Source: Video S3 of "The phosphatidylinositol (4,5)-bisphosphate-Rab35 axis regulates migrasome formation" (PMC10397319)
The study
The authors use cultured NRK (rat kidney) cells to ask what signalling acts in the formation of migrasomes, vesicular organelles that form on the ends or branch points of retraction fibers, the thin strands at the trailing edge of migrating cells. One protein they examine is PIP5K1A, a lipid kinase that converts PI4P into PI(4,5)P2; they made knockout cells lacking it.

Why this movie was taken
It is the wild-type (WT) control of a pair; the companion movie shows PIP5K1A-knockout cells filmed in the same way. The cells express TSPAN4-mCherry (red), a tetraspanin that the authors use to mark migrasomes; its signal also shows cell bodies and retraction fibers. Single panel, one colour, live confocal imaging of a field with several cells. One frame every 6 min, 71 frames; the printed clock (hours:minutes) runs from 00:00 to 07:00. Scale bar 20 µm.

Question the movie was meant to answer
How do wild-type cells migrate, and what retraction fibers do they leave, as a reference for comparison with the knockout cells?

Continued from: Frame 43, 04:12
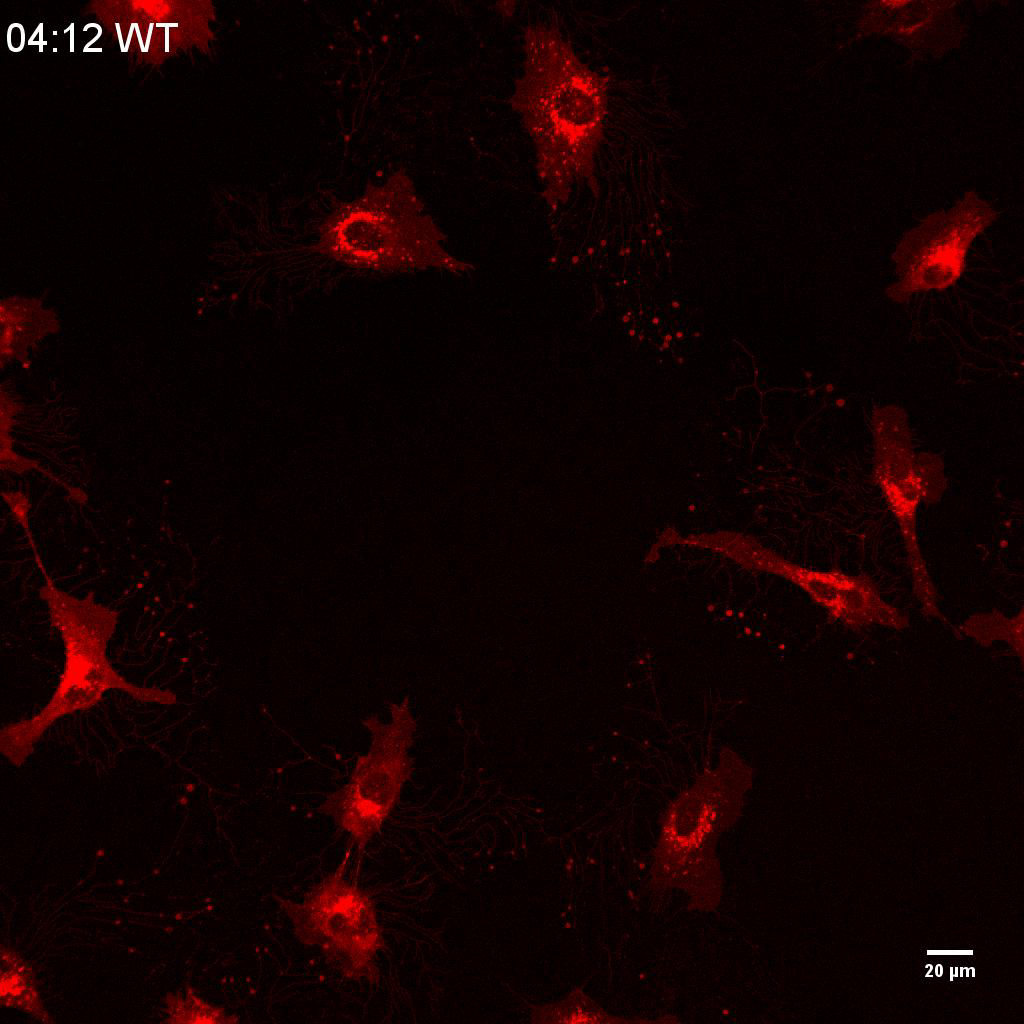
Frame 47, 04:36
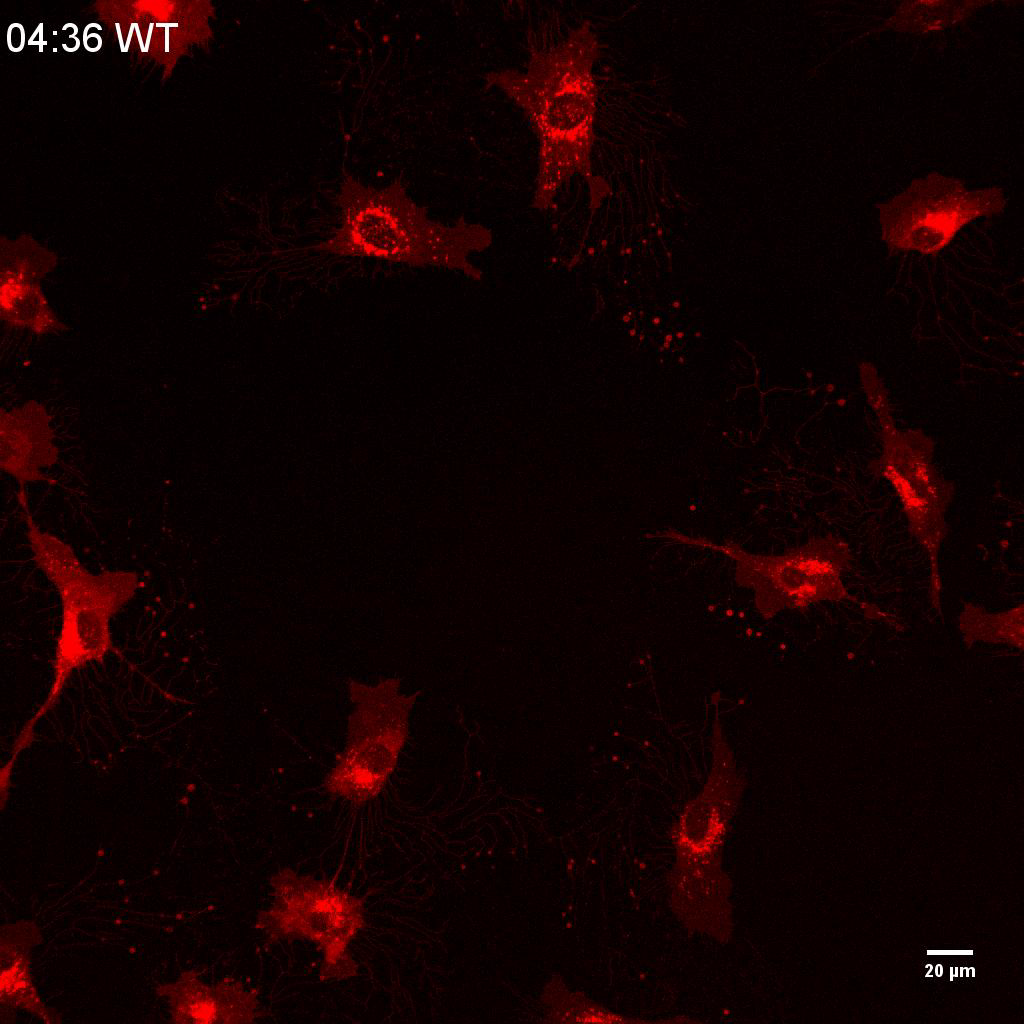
The three-armed cell finally moves its body, and its arms become trailing structures. The side arm collapses to a thread by 04:18, then the lower-left front thins into a long tail. A lamella spreads on the opposite flank toward the migrasomes that grew on its own earlier fibers, which stay put, and the nucleus follows by about 26 µm in 24 min, its fastest move so far. Curved fibers left along the retracted flank mark where its membrane stayed anchored, probably as contraction cleared the rear; the first small beads show at their ends by 04:36.

The upper right cell sends a thin process along its old fibers that reaches the row of young migrasomes by 04:30. The fibers may be serving as an adhesive track, although overlap by chance is possible.

The lower central pair continues apart: the upper cell's lamella spreads away from its partner, its nucleus advances about 10 µm, and the strands between them stretch to nearly 40 µm without all breaking. They could be retraction fibers or intercellular tethers.

The lower daughter draws both ends of her spindle into thin processes and broadens around the nucleus, which shifts about 20 µm toward her old long arm. Her sister elongates. The lower right cell tapers one end but barely travels.

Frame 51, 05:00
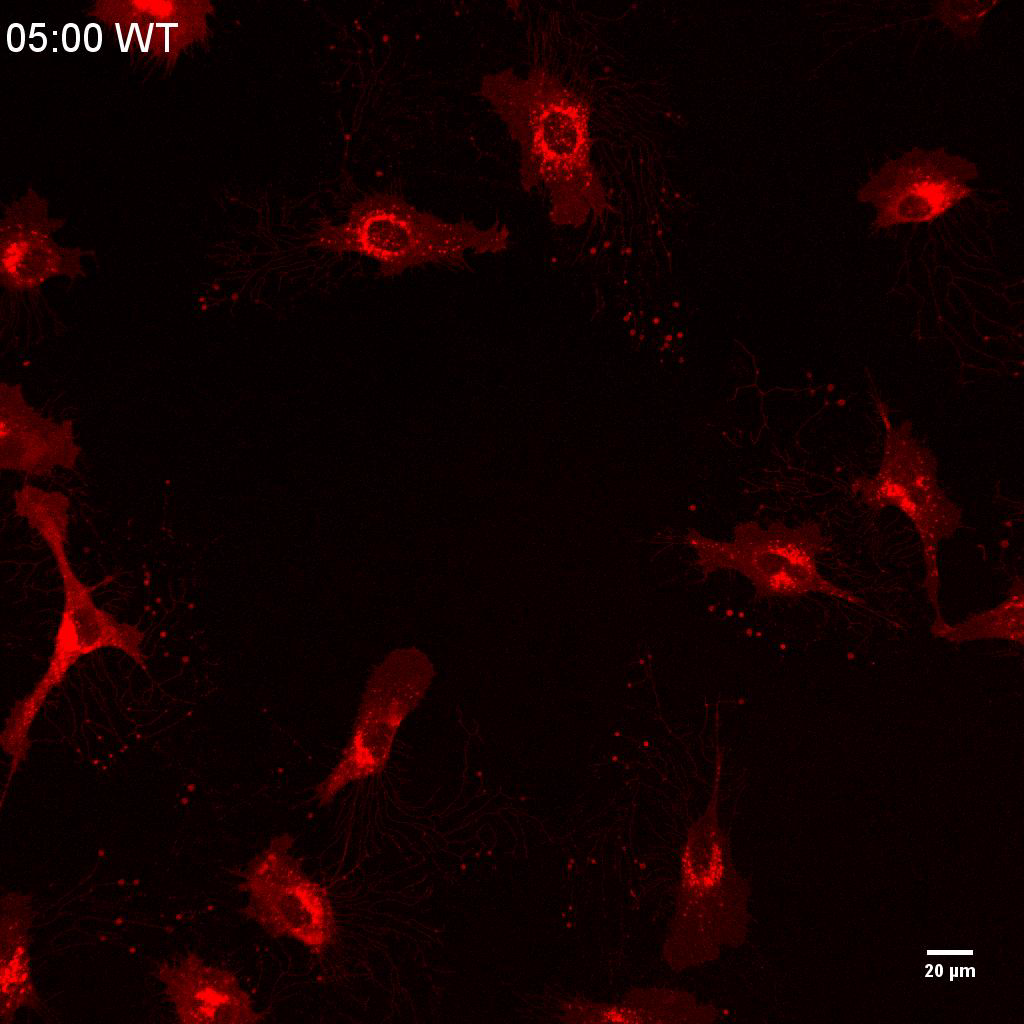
The three-armed cell's recent trail is turning into migrasomes. Along the ends of the curved fibers, beads rise from about five at 04:36 to at least seven by 04:48 and form a clear row by 05:00, roughly 50 min after the cell edge left those sites. This is a direct view of beads appearing after fibers, as expected if TSPAN4 gathers on membrane already drawn out. The cell meanwhile reopens its trailing arms: the upper tip respreads from 04:48, the lower-left and side arms thicken, the flank lamella narrows, and the nucleus hardly moves.

The upper right cell widens its new process into a lamella over its own trail and shifts about 11 µm back that way. Several of its younger beads there are lost from view as the lamella arrives, perhaps torn off, engulfed or covered, while the older cluster beyond stays put.

The lower right cell now has one front: its lamella advances, its opposite end thins to a thread, and its nucleus follows by about 15 µm.

The lower daughter respreads her old process by 04:48, then withdraws it some 20 µm between 04:54 and 05:00, leaving fine fibers. Her sister's lower tail meets a neighbour's protrusion. In the lower central pair, the taut strands fade or break.

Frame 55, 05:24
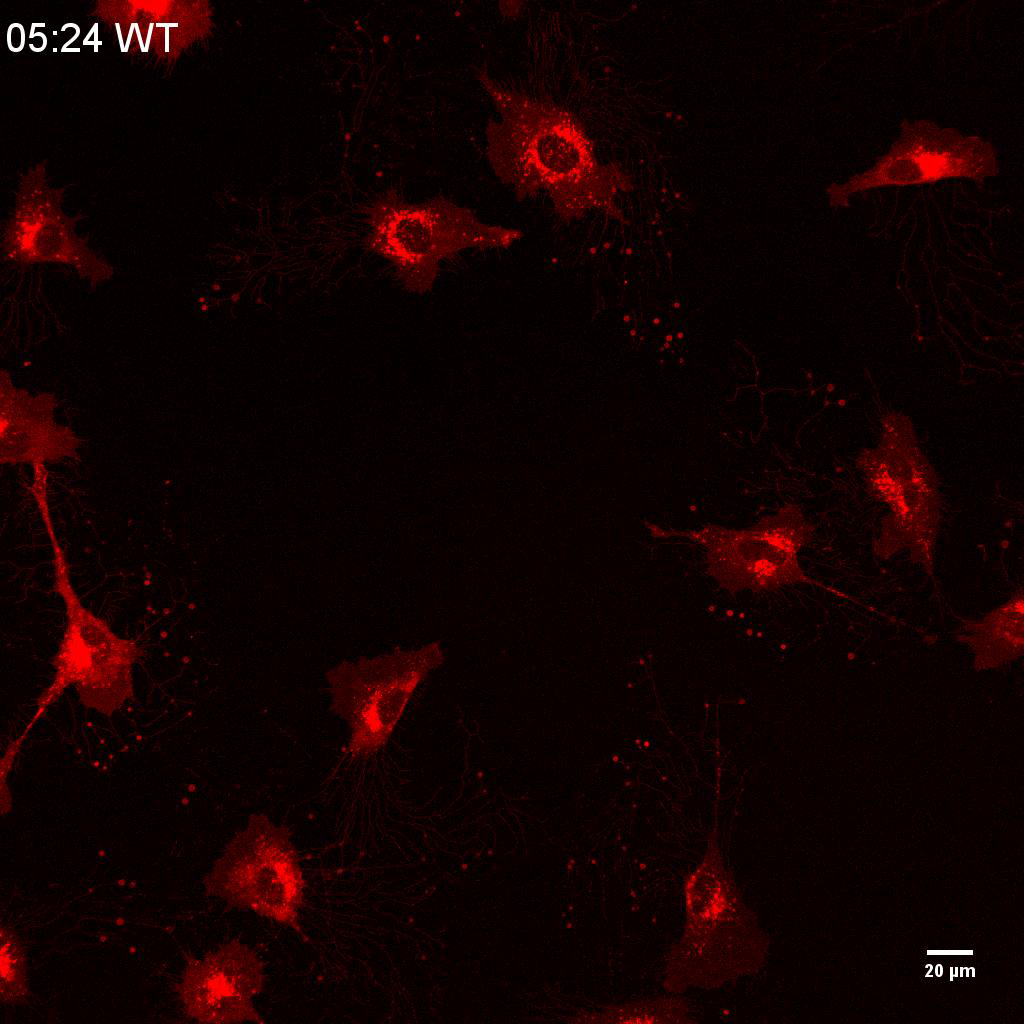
Several cells hold their polarity through this interval, so net travel rather than arm turnover draws most of the new fibers. In the lower central pair, both nuclei advance about 15 µm. The upper cell pulls in its tail between 05:18 and 05:24, leaving it as fibers, while its front widens to one side; its partner crawls off at a wide angle to it, trailing its own fan. The lower right cell keeps its front and thread-like tail, moving about 15 µm, and new beads are appearing on the fibers it left beside its earlier path, probably migrasomes maturing an hour or more after those fibers formed. The upper left cell continues forward.

The three-armed cell's upper tip collapses to a strand reaching its neighbour's edge, as a bulge, probably membrane and cytoplasm, sits in the arm at 05:12. A new lobe spreads over its own fibers from 05:12 toward the new row of beads, but the nucleus barely moves.

The lower daughter re-extends the process it had withdrawn, as a thin arm about 20 µm long. Her sister withdraws the tail that had met the neighbour, leaving a thread; contact-induced release is possible. Most older migrasomes stay put.

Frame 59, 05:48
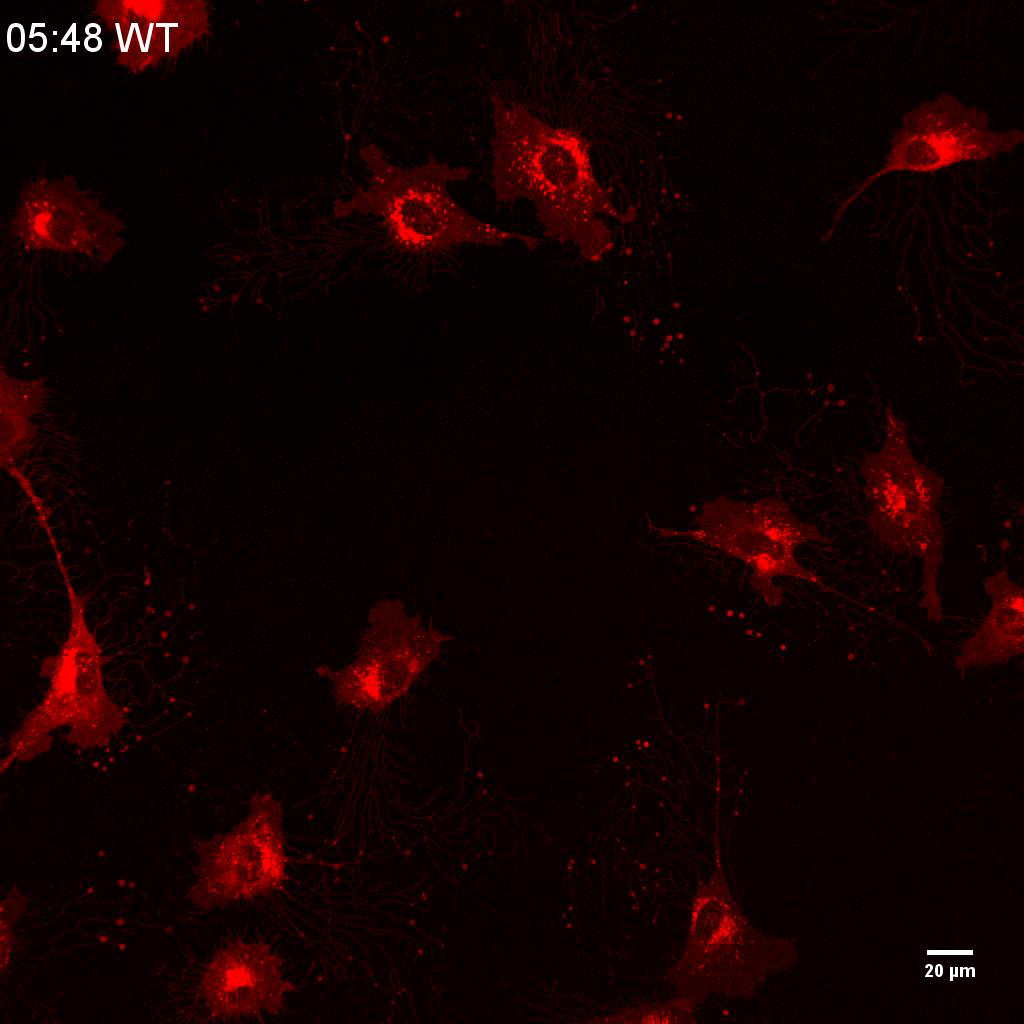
Some cells convert old arms to tails and reopen others as fronts. In the three-armed cell, a bulge enters the lower-left arm at 05:30, the arm thickens by 05:36 and merges with the lower lamella, and the nucleus follows by about 15 µm. Its opposite flank retracts into branched fibers and the upper arm thins, as expected if contraction shifts membrane and cytoplasm toward the new front.

The upper left cell's leading arm tapers as it comes close to its neighbour, while a lamella spreads on the far flank from 05:42; no clear contact is visible yet, so a nearby cell may or may not have redirected it. That neighbour, the upper right cell, spreads further back over its own younger trail, and the beads there drop to about three in view, some covered by its lamella.

The lower daughter loses her re-extended arm to a thread; her sister regrows a process along her lost tail, so retraction fibers may offer adhesive tracks for respreading.

The lower central pair and lower right cell keep travelling, their nuclei advancing roughly 10–13 µm and lengthening the trails. Beads keep appearing on the lower right cell's older fibers; the older cluster below the upper right cell stays put.

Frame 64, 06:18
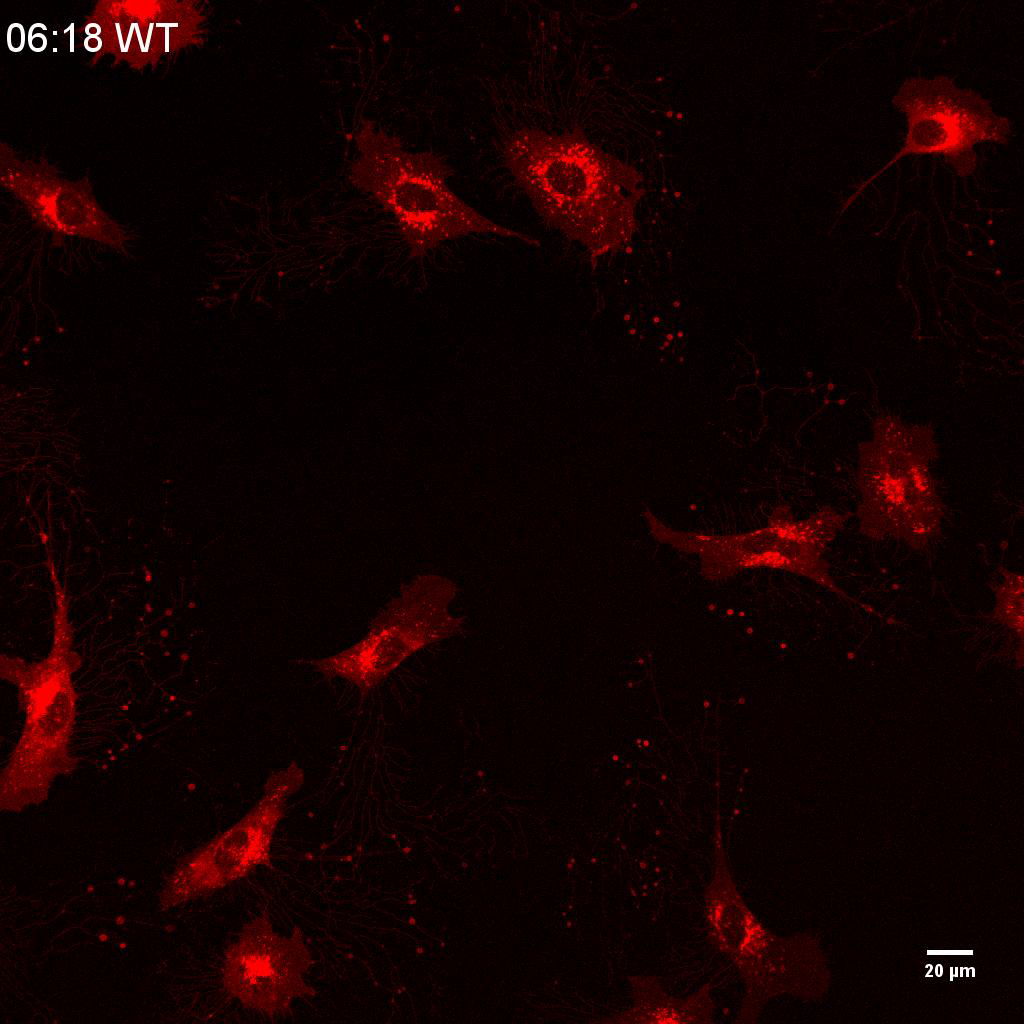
The three-armed cell resolves its long contest between arms by releasing the upper one. As the spread neighbour at that arm's far end leaves view, it exposes dense fibers. A bulge appears in the arm at 05:54 and travels down it until, by 06:12, it has merged into a thick stump at the body. Released tip adhesion with elastic recoil probably returns this membrane and cytoplasm, while the anchored remainder becomes beaded fibers. The lower lamella widens, passing over part of the bead row on its curved fibers and then clearing it, and the nucleus follows by about 18 µm. Curved fibers lengthen along the opposite flank. A new side lobe means polarity may still not be fixed.

The lower central pair each elongate: the upper cell tapers its rear and spreads a front, its nucleus advancing roughly 11 µm.

The lower daughter refills her lower thread by 06:00–06:06, then thins it as her opposite arm thickens. Her sister withdraws both processes and spreads compactly, so her regrown tail was transient.

The lower right cell's fibers now carry nearly twenty beads, about twice the number an hour earlier, so its trail is still maturing. The upper right cell covers most of its younger beads, while the older cluster beyond them persists.

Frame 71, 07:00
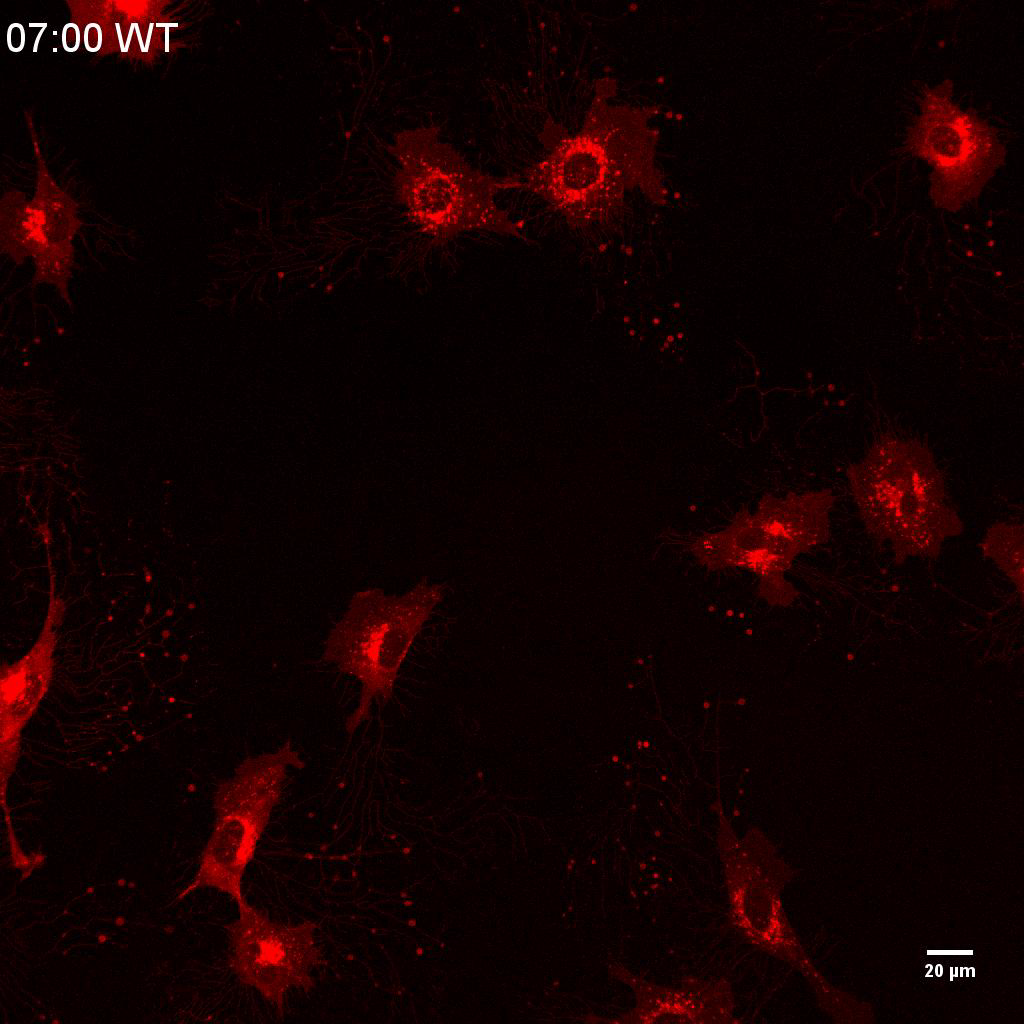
The cells end the movie still reassigning their fronts. In the three-armed cell the lower lamella narrows from 06:30 into a long stalk with a spread tip; the nucleus moves about 15 µm sideways, probably following the side lobe, and lengthens the curved fibers behind it.

The upper left and upper right cells meet: their lamellae touch by 06:42, the upper left cell draws in its tapered arm, and by 07:00 the bodies have pulled back with thin strands between them, as contact inhibition of locomotion would produce. The lower right cell narrows its front to an arm and spreads a lamella over its former tail by 06:48, its nucleus shifting back. The upper cell of the lower central pair sends a process over its own fibers. Its partner touches the compact cell below, with no retraction yet. The lower daughter collapses her long arm by 06:48, leaving fine fibers.

About a third of the beads bright at the start are still visible in place, nearly all where no cell has crossed, while many new ones have formed. The wild-type baseline is therefore motile cells with intermittent polarity, abundant branched fibers, and migrasomes that keep forming but are often lost; PIP5K1A's contribution cannot be judged without the knockout.

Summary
These rat kidney cells migrate by pushing out competing lamellae and, probably through actomyosin contraction, withdrawing the edges that lose. Membrane still held to the substrate becomes retraction fibers, and TSPAN4-rich beads, probably migrasomes, grow on them later. Filming starts with trails already present. By 01:30 most cells have dropped some arms and drawn new fibers. The first new bead set appears below the upper right cell between 02:00 and 02:36. The large right cell rounds at 02:18, divides by 02:48 and respreads by 03:00; its daughters part by 03:42 and make fibers of their own. The lower central pair breaks its strands between 04:12 and 05:00, and its members then diverge (05:24). The three-armed cell repeatedly changes fronts, grows a row of beads on recent fibers by 05:00, and releases its upper arm around 06:12. The two upper cells touch at 06:42 and pull back. Polarity is still changing at 07:00. Beads typically become visible about one to two hours after the cell edge leaves a site, and in some places within 50 min.

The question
The movie answers clearly, in descriptive terms, for wild-type cells. Their nuclei usually advance at 0.3–0.6 µm/min when a cell travels, with one burst near 1 µm/min (three-armed cell, 04:12–04:36), and polarity is intermittent. The upper left cell ends about 55 µm from its start, whereas the upper right cell nearly returns to its own despite leaving long trails. Cells leave parallel sheaves, branched or curved fibers and bead-bearing trails, and beads visible outside cells rise from roughly 90 to 160 during filming. TSPAN4 enrichment and position suggest migrasomes but do not prove it. The companion knockout movie, counted the same way, also has fibers but fewer beads, roughly 40 rising to 80, and bright ones are scarcer still. That agrees with published work placing PIP5K1A and local PI(4,5)P2 upstream of Rab35 and integrin α5 at migrasome sites (PMC12408842), but it is one field of each, and PI(4,5)P2 is not imaged here.

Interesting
First, the dividing cell stays ringed by retraction fibers, and its daughters respread within its halo (02:18–03:24). Such fibers guide respreading in other cells (PMC7614879). I am sure of the division but not of guidance here; cutting fibers by laser before cleavage would test it.

Second, migrasome fate seems to depend on whether a cell returns. Of 58 bright beads present at the start, 20 are still visible at 07:00, 8 are hidden under cells and 30 are gone. Only 1 of 16 that a cell crossed and then left remains, against 19 of 34 never crossed. Below the upper right cell, old beads persist where the fibers have faded, suggesting migrasomes keep their own substrate attachment. Uptake, tearing or rupture could explain the losses under cells. I am fairly sure of the association but unsure of the cause; membrane and integrin labels with z-stacks, plus a lumenal dye, could separate these.

Third, cells often regrow arms along their own fibers, as the upper right cell does by 04:30 and a daughter by 05:48. Fibers may serve as adhesive tracks, but chance overlap is possible, so my confidence is low. Comparing regrowth directions with randomized ones, or removing trails by laser, would test this.

